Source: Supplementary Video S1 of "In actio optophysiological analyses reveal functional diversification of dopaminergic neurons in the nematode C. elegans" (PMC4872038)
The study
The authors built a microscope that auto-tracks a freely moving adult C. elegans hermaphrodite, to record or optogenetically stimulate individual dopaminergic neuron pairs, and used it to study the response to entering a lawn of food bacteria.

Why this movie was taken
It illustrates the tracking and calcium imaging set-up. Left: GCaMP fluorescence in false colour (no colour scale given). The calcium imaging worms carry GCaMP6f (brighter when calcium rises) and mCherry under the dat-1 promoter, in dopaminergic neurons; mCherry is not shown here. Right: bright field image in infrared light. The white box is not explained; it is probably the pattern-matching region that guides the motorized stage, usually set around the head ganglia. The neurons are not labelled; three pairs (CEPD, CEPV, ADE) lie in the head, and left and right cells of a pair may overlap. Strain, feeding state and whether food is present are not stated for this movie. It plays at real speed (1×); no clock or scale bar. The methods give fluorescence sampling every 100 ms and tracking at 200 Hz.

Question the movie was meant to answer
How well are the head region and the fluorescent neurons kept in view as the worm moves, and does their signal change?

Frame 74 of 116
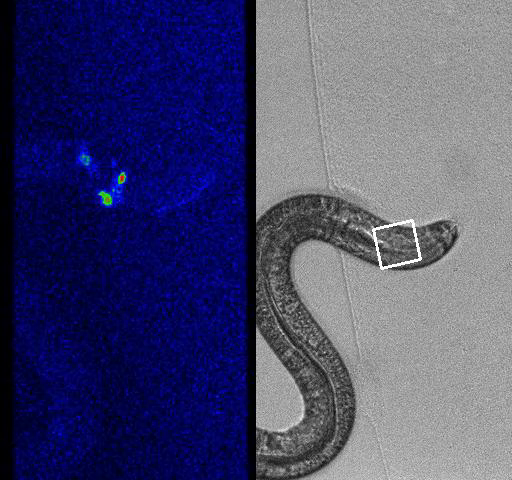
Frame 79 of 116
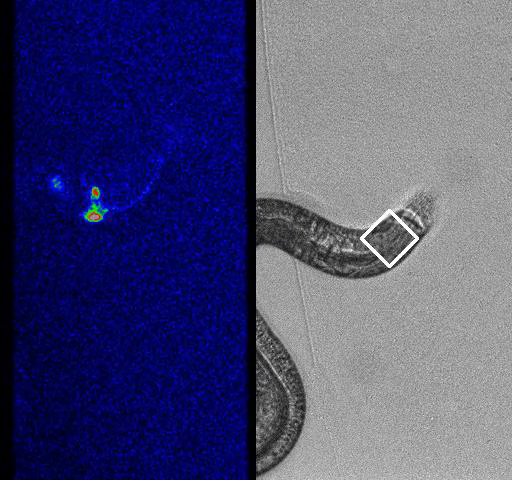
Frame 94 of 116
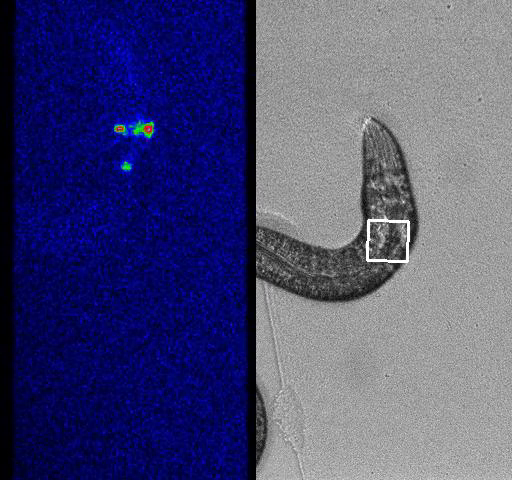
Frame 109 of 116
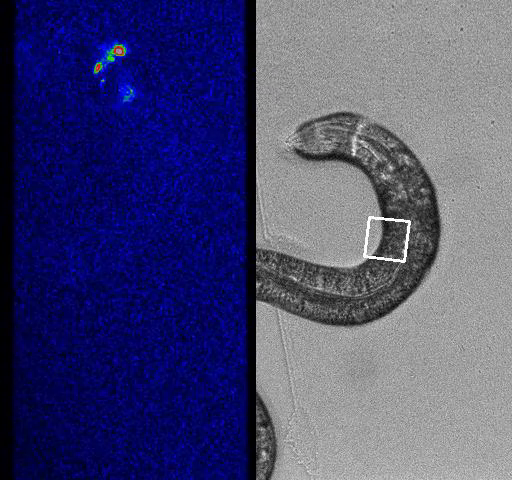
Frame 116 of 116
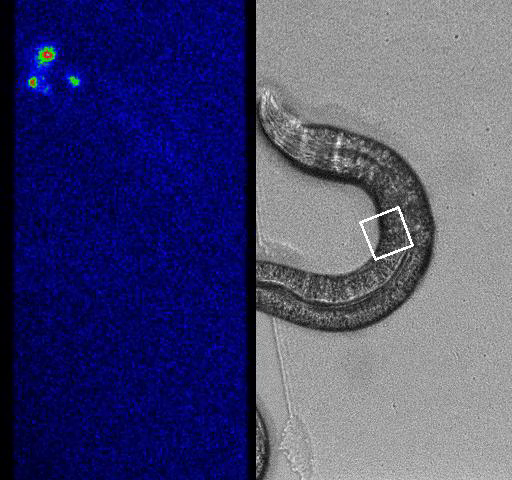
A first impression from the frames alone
A bright transverse line moves tailward over the head as the worm advances. A bright transverse line lies close to the nose tip around frame 96 and progressively farther back by frames 102, 109 and 116, with paler, striated tissue ahead of it and darker tissue behind. Because its distance from the nose grows as the worm advances, it is probably not a fixed anatomical landmark. It stays roughly in place relative to the residue on the lawn edge, by coarse reading. It may be a fluid contact line or the boundary of a bacterial layer that the head pushes under or through. A similar paling of the nose at frames 63-67 and 76-79 suggests repeated immersion, so the mechanical stimulus to the CEP cilia may depend on surface film forces as well as texture. The notes do not describe this line.

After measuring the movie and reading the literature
Bright line stays with lawn as worm passes
In one worm gliding through a thin wet bacterial lawn, a bright line starts at the nose tip and slides back over the whole head because it stays nearly still on the lawn while the worm moves, so it is not part of the worm's body; it is probably, but not provably from this view, where the nose broke the lawn's wet surface.

A worm entering a bacterial lawn is thought to feel it through mechanosensory dopaminergic endings at the nose. In this tracking movie a bright line runs across the head inside the lawn and appears to move tailward. I asked whether it belongs to the worm or to the lawn. The evidence is one worm in one movie. The cause could not be tested: there is no side view, no cell-free film, no second bright-field worm, and the movie ends before the body clears the site.

The stage moves, so I measured lawn displacement from lawn texture with the worm masked and viewed the head in lawn coordinates. The line is born at the nose tip at frame 94. From 95 to 116 it shifts 33 px net while the nose advances 110 px net along a 203 px path; nose-to-line distance grows from 10 to 93 px. It is about 71 grey levels brighter than its flanks, against 4-10 at control positions on the same body, and in 22 of 22 frames it does not continue outside the body. The CEP cell bodies, an independent head marker, move 132 px, and the line passes them around frame 110, give or take several frames. The first reader's refutation test, constant distance from the nose, fails clearly. The line is not anatomy.

Three of three lines measured behave this way: the main one, one at frames 77-81, and a weaker one at 109-116.

The likeliest cause is the wet lawn surface. At the start, tissue ahead loses the dark rim of an object in air, and a halo surrounds the dipped tip; the lawn is 30-40 um thick. Four results count against a simple contact line: it persists when both sides have dark rims, tissue ahead becomes darker than tissue behind, it creeps, and its angle follows neither body nor lawn cleanly. A pinned film step on the worm and a body-wide groove seen through it are not separable here.

That film forces stimulate the CEP endings is untested. Displayed GCaMP area rises at frames 75-77 with the first strong dip, but a smaller paling brought no rise and the later peak began before the main line.

The paper's text passages, Figs 1-4 and Fig. S1 show none of this. Menisci around worms on agar are known; a line crossing the head at food entry was not found in my searches. Modest interest.

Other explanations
1. Ridge or groove in the lawn or agar, seen through the body with light from below. For: near-stationary, persists after both sides look alike, turns less than the body does, light passes lawn then worm. Against: no trace on its extension outside the body in 22 of 22 frames, though a groove as narrow as the body would also give this; it creeps; rim loss ahead at onset. About 25%; decisive test is whether a mark stays after the worm leaves, not in the movie.
2. Anatomical landmark, annulus or skin fold. Against: nose distance 10 to 93 px; overtakes the CEP cell bodies. A fold held in place by ground contact is a weak variant. Under 5%.
3. Nose lifted out of focus, line as focus boundary. Against: sharp line and sharp striations ahead of it. About 5% as sole cause; a lift or dip may start each line.
4. Camera dirt, stage jump, compression or repeated frames. Against: static pattern removed, line moves in camera coordinates with the lawn, no duplicate frames by frame difference. Under 1%.

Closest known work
Nearest opened: PMC7202895 (passages), which attributes bacterial accumulation around worms on agar mainly to a 'capillary meniscus around the animals', citing Rabets 2014 and Gart 2011 (not opened). Same physics; what is left as new is only a line that forms at the nose during head swings in a lawn and passes over the head, in one worm.
PMC4872038 (source, opened): same movie, mechanical food entry; no line or film.
PMC13518797 (opened, passages): touch neurons respond to surface mechanics in crawling, without food; film words searched gave only a lawn passage.
PMC13401234 (opened): food entry slowing as mechanosensory; only the abstract passage returned, nothing on a line.
PMC4277086 and PMC11057871 (opened, searched for film words): no match.
PMC4424945 (listed only): 3-D behaviour imaging.

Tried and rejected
First lawn registration hit its search limit at 74-76 and 102-104 and was rerun wider. Panel alignment by autofluorescence gave scattered offsets, so constant nose-to-CEP distance was fitted; CEP crossing time is approximate. The z values in a check come from picking a maximum and are not used; the shifted control in a check replaces them. The angle test was run to separate a line on the worm from a mark in the lawn and did not. The calcium rise was not treated as evidence of cause.

